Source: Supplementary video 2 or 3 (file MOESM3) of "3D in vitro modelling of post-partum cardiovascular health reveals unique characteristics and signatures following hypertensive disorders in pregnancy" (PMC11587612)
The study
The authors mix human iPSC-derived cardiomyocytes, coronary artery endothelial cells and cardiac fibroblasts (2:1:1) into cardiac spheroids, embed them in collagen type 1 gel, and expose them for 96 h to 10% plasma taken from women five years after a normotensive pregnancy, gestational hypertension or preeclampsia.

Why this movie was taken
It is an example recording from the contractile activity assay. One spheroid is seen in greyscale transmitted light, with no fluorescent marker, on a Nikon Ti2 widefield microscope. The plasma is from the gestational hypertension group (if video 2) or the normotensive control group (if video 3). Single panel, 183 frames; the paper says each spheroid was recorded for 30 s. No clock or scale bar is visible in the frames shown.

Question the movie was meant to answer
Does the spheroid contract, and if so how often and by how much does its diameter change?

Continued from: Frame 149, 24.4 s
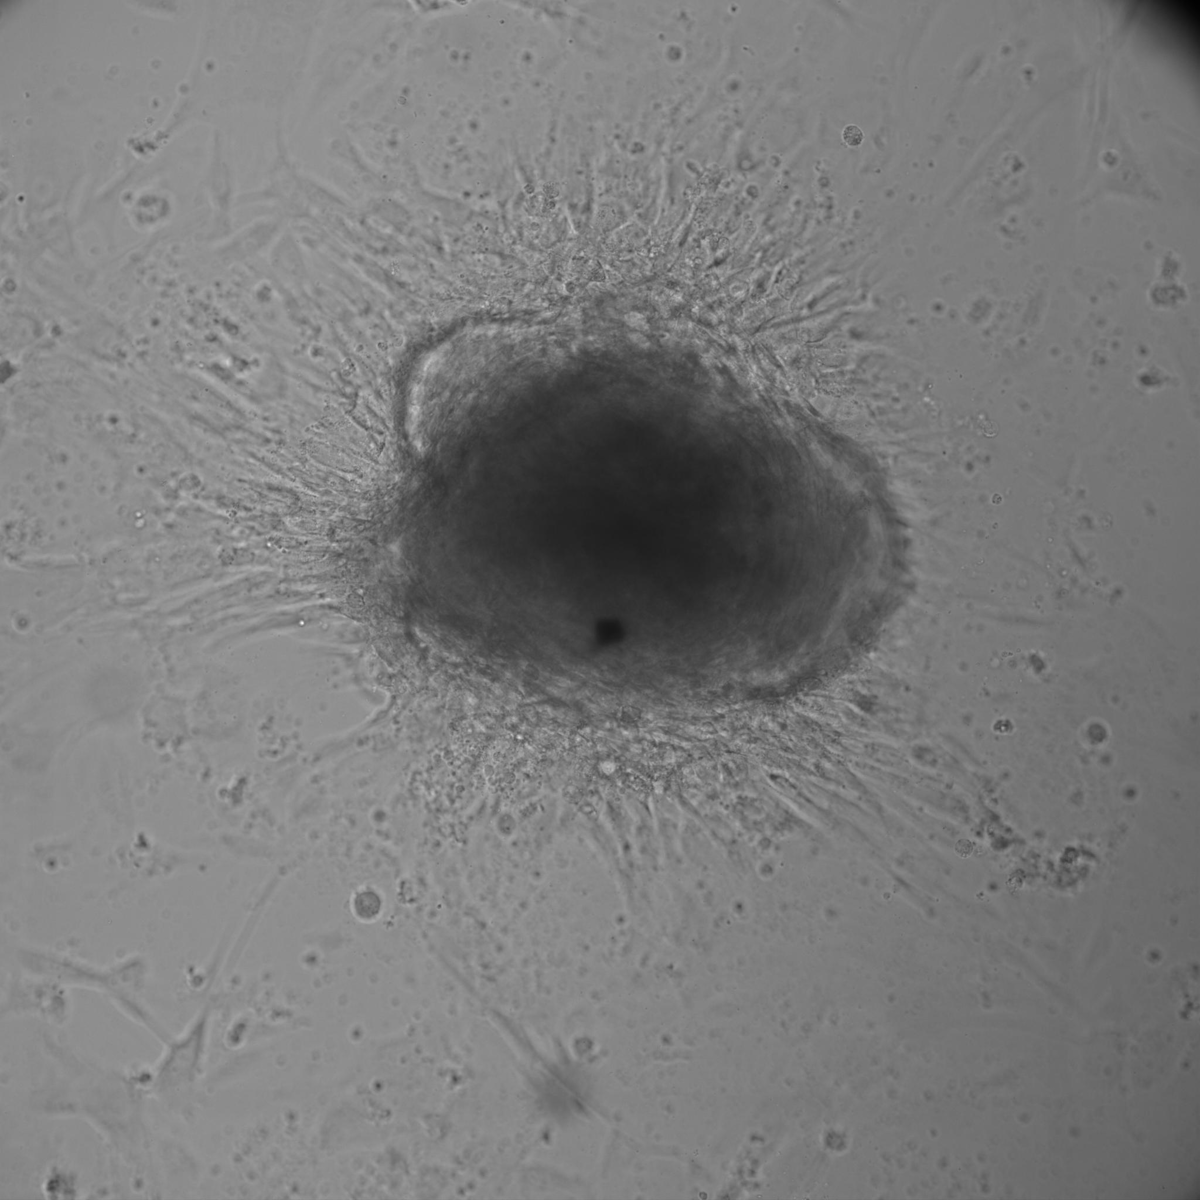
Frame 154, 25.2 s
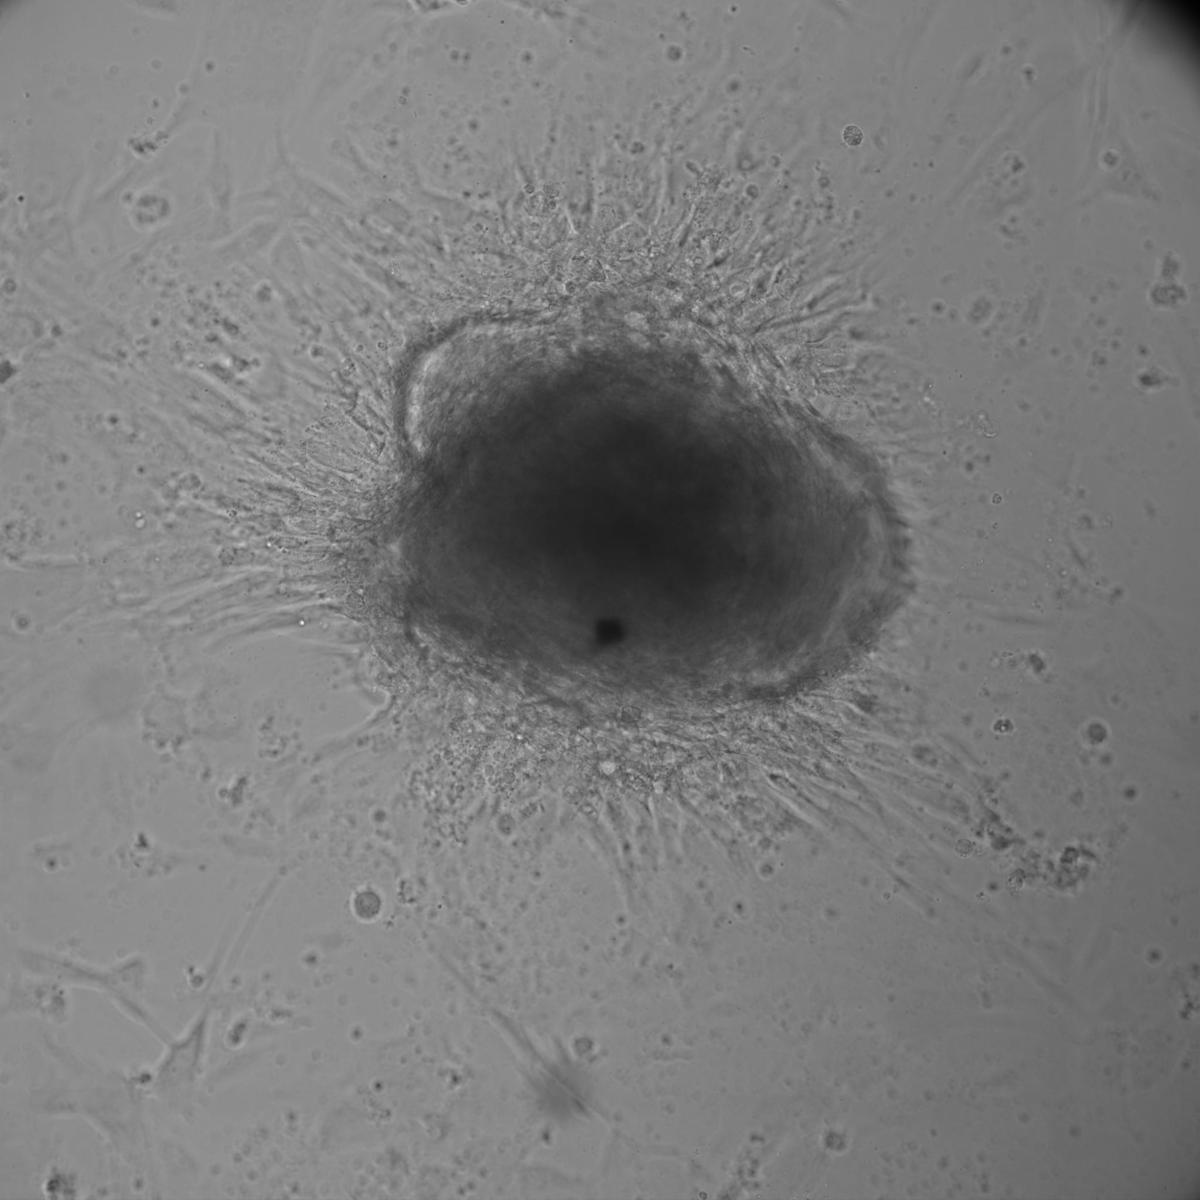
The cardiomyocytes remain in diastole from 24.4 to 25.2 s. The translucent shoulder stays rounded, and the dark inclusion and the roots of the outgrowing cells near it do not shift.

The pause since the tenth onset, near 23.15 s, is now about 2.1 s, just short of the shortest interval this tissue has shown. Quiet is therefore expected and says nothing unusual about rhythm. The steady resting shape suggests that diastolic tension is unchanged after the early tenth beat, with cytosolic calcium probably low again, though neither is measured here.

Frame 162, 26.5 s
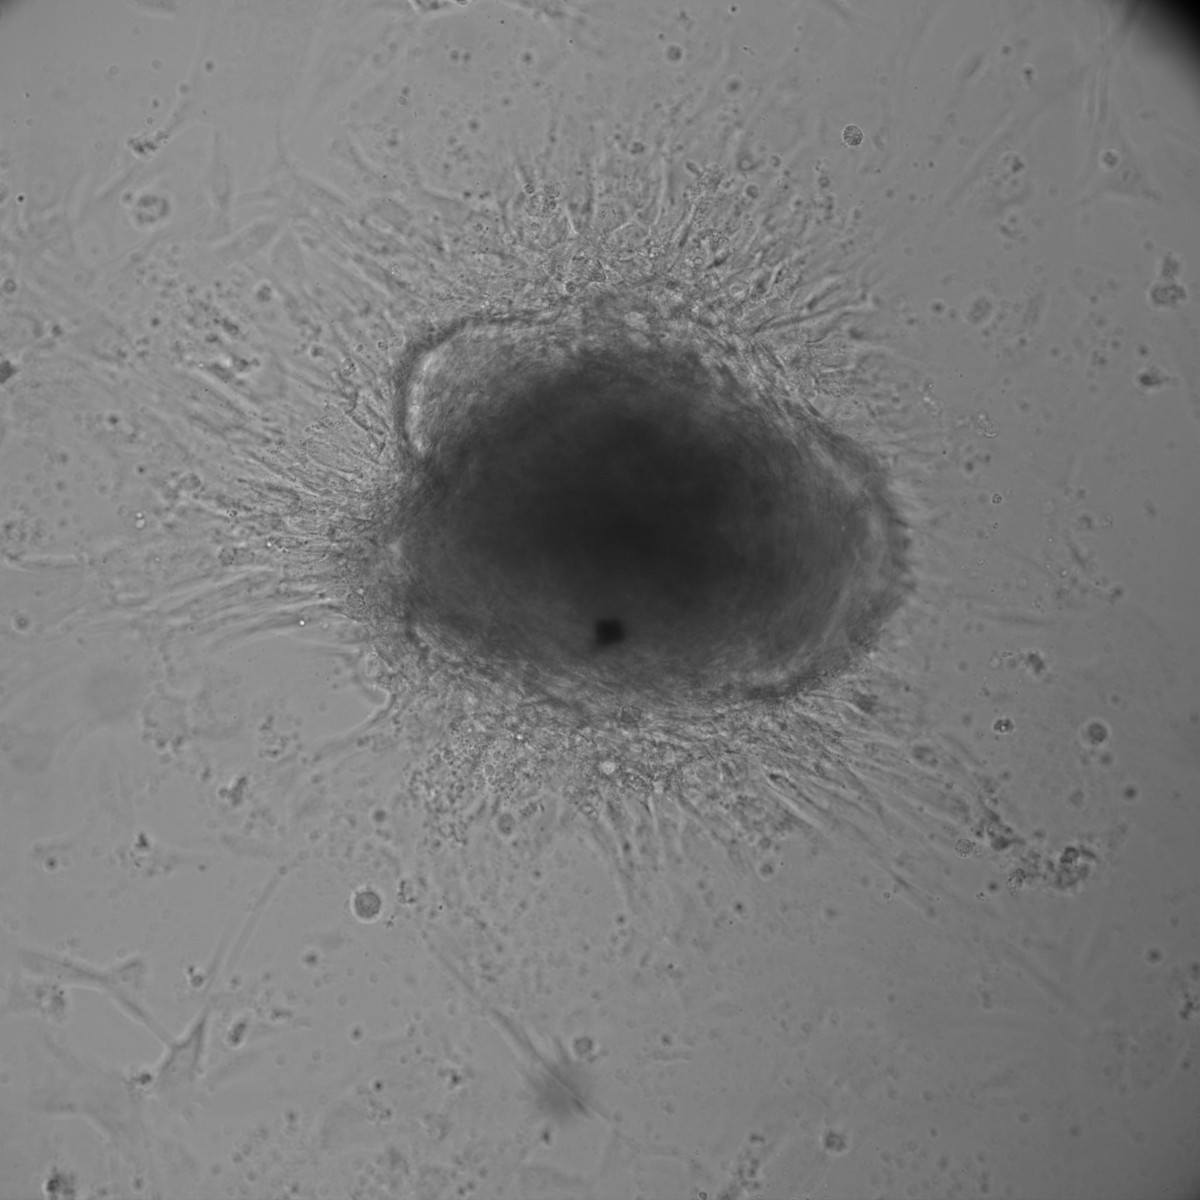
The cardiomyocytes have fired an eleventh time and are almost relaxed. Deformation is just beginning at 25.7 s and reaches its peak at about 25.9 s, with the translucent shoulder buckled, the bright fold at its corner and the dark inclusion shifted toward the nearest margin. The shoulder then reopens, more slowly than after most earlier beats, and at 26.5 s a small residual deformation, about a tenth of the peak, is still left.

The interval from the tenth onset is about 2.6 s, so the early tenth beat was followed by a return to the usual range rather than by another early one. Peak displacement is unchanged. The slow end of this relaxation recalls the first, third, sixth and eighth beats. Lingering calcium, slowly detaching crossbridges or recoil of the stretched matrix could each cause it, and this movie cannot separate them.

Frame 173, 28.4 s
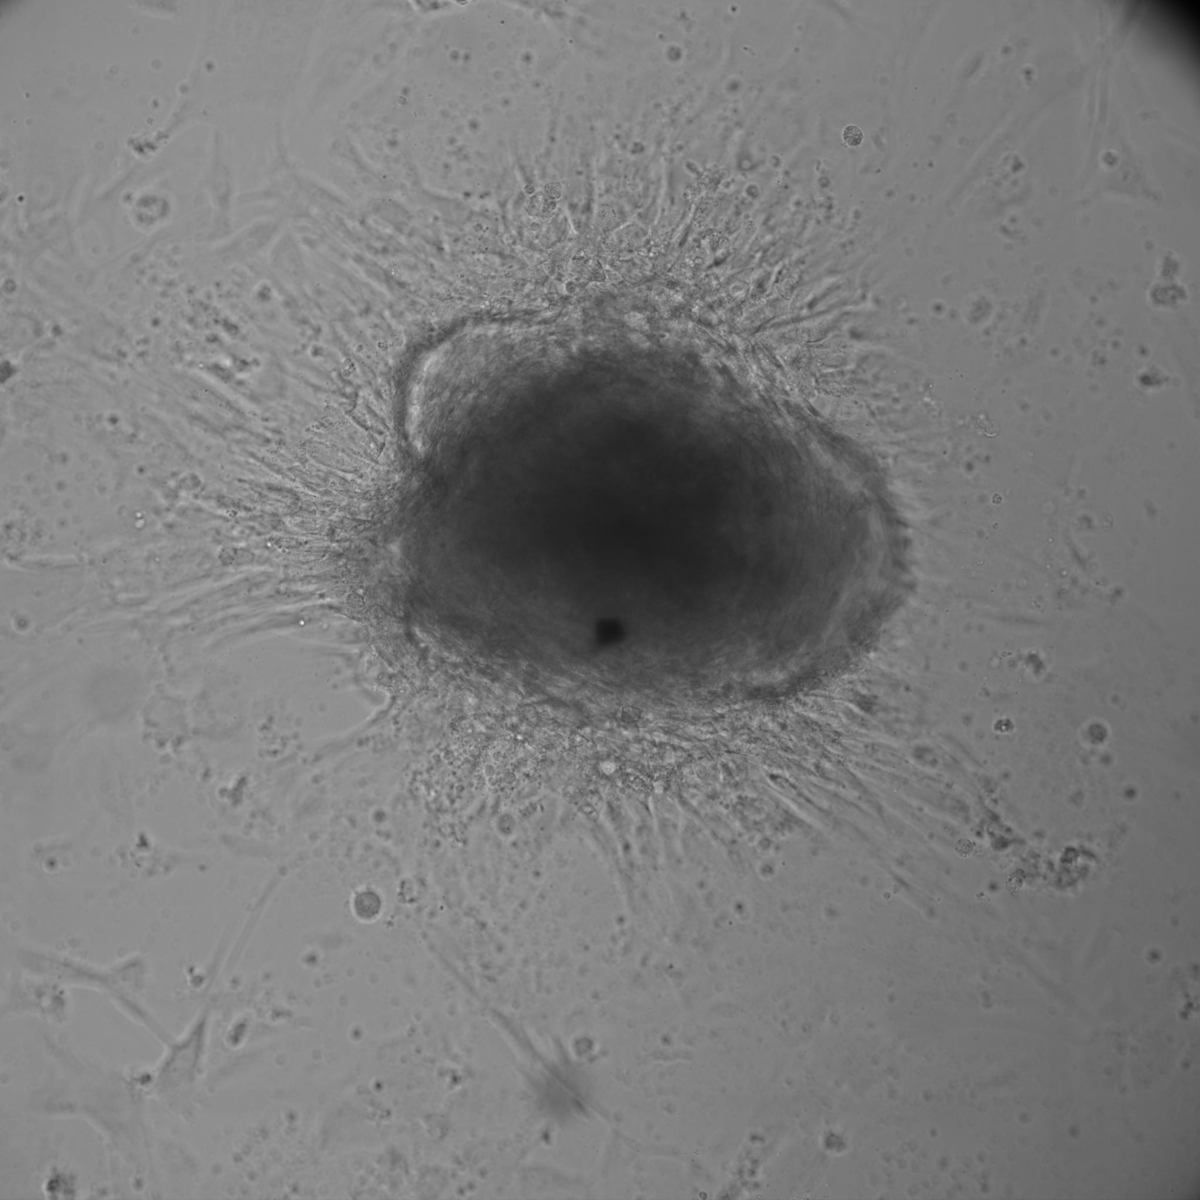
The cardiomyocytes finish relaxing by about 26.7 s and then stay in diastole to 28.4 s. The translucent shoulder is rounded, and the dark inclusion and the tissue inside the opposite flank keep their resting positions.

The eleventh twitch therefore lasted about 0.9 to 1.0 s, the longest end of the range seen here. The pause since its onset is now about 2.6 s, near the upper end of the earlier intervals of 2.2 to 2.7 s, so the next beat is due. Eleven beats in 28.4 s correspond to about 24 per minute. The unchanged resting shape gives no sign of contracture or of fading diastolic tension, even after ten intervals of repeated loading.

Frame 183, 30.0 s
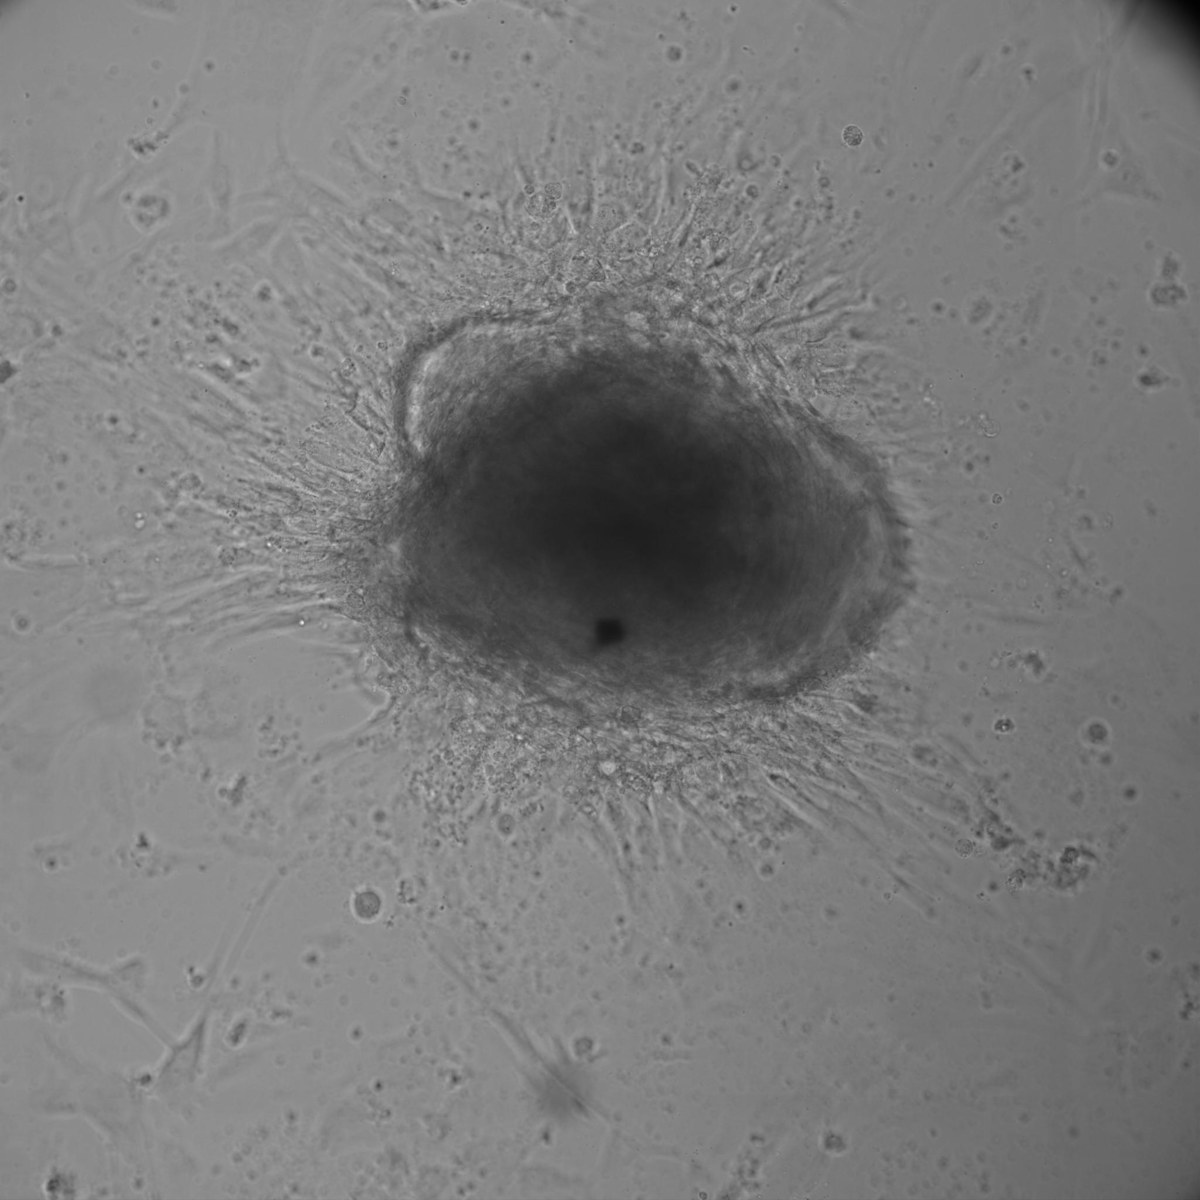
The cardiomyocytes have fired a twelfth time, at full strength, and relaxed into diastole. Deformation is barely detectable at 28.5 s. By 28.7 s the translucent shoulder is fully buckled, the bright fold is at its corner, tissue inside the opposite flank is drawn inward and the dark inclusion has shifted toward the nearest margin. Shortening is still near its peak at 28.8 s, has halved by 29.0 s and is gone by about 29.3 s.

The interval from the eleventh onset is about 2.8 s, the longest of the recording, but the displacement is the same as in earlier beats. A slightly later beat fits ordinary variation in the drift to threshold; whether it begins a slowing cannot be told from one interval.

The spheroid therefore contracts fairly regularly, 12 times in 30 s or about 24 per minute, with constant displacement, full relaxation after every beat and little narrowing of its outer diameter. One unlabelled spheroid cannot show a plasma effect.

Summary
Cardiomyocytes in this mixed cardiac spheroid fire spontaneously and fairly regularly. Each calcium-triggered shortening deforms the tissue, which then relaxes, probably as calcium is cleared. Twelve twitches begin near 1.3, 3.8, 6.1, 8.5, 10.9, 13.4, 16.1, 18.5, 21.0, 23.2, 25.7 and 28.6 s. Intervals run from about 2.2 to 2.8 s (mean 2.5 s), as expected of a loosely timed pacemaker with every impulse captured.

At each beat the translucent shoulder buckles toward the core and tissue inside the opposite flank draws inward, while the dark inclusion and the core tissue opposite it move apart across the short axis. The tissue thus shortens in one direction and thickens in another. Displacement of the inclusion varies by only about 10% between beats, no more than the spacing of the frames could explain. The rise takes about 0.3 s or less, and rest is regained 0.65 to 1.0 s after onset. The same resting shape returns every time, so there is no sign of contracture or lasting remodelling. Outgrowing cells on the shoulder side are tugged inward very slightly at each beat, while distant cells hold still.

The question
Yes, the spheroid contracts: 12 times in 30 s, or about 24 beats per minute, taking the stated recording length as correct. Every twitch shows at the shoulder, the inner opposite flank and the dark inclusion. The rate is slow but inside the 12 to 66 per minute measured in isolated iPSC-derived cardiomyocytes (PMC3984432).

The movie answers the diameter question less well. The top of the shoulder's rim moves inward by about 1% of the spheroid's length and the inclusion by about 0.5%, but the outer outline away from the shoulder moves by only about 0.2% or less. The dense body shortens by roughly 1 to 5% along its length and widens by 1 to 4% across it, depending on where its edge is drawn, so no single percentage is reliable. There is no scale bar, and one spheroid of uncertain plasma group cannot show a plasma effect.

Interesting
The thin shoulder and inner tissue move far more than the anchored outline. Cells and gel may restrain the rim, making outer diameter an insensitive measure of force. I am confident of the uneven motion, less so of its cause. Displacement mapping before and after softening the collagen with collagenase would test it.

Relaxation is slower than onset in every beat, as in isolated iPSC-derived cardiomyocytes (PMC3984432). Five of the twelve beats (first, third, sixth, eighth and eleventh) also linger near a fifth of peak and end about 0.2 s later. The intervals after them average 2.6 s, against 2.4 s after the others. Slow calcium removal might lengthen both relaxation and the cycle, but the difference is about one frame, the sample is small, and uneven frame timing could mimic it. Faster, time-stamped imaging with a calcium reporter, then SERCA inhibition, would decide.

Intervals vary by about 7%. The shortest, near 21 to 23 s, is followed by two of 2.6 and 2.8 s. This could be ordinary pacemaker jitter, and eleven intervals are too few for a trend. The paper's other two example recordings beat near 40 and 29 per minute if they also last 30 s, so rate differs between spheroids. Plasma is one possible reason; another is temperature, since iPSC-derived cardiomyocytes slow on cooling (PMC10098744). Replicates at logged temperature would be needed to tell.

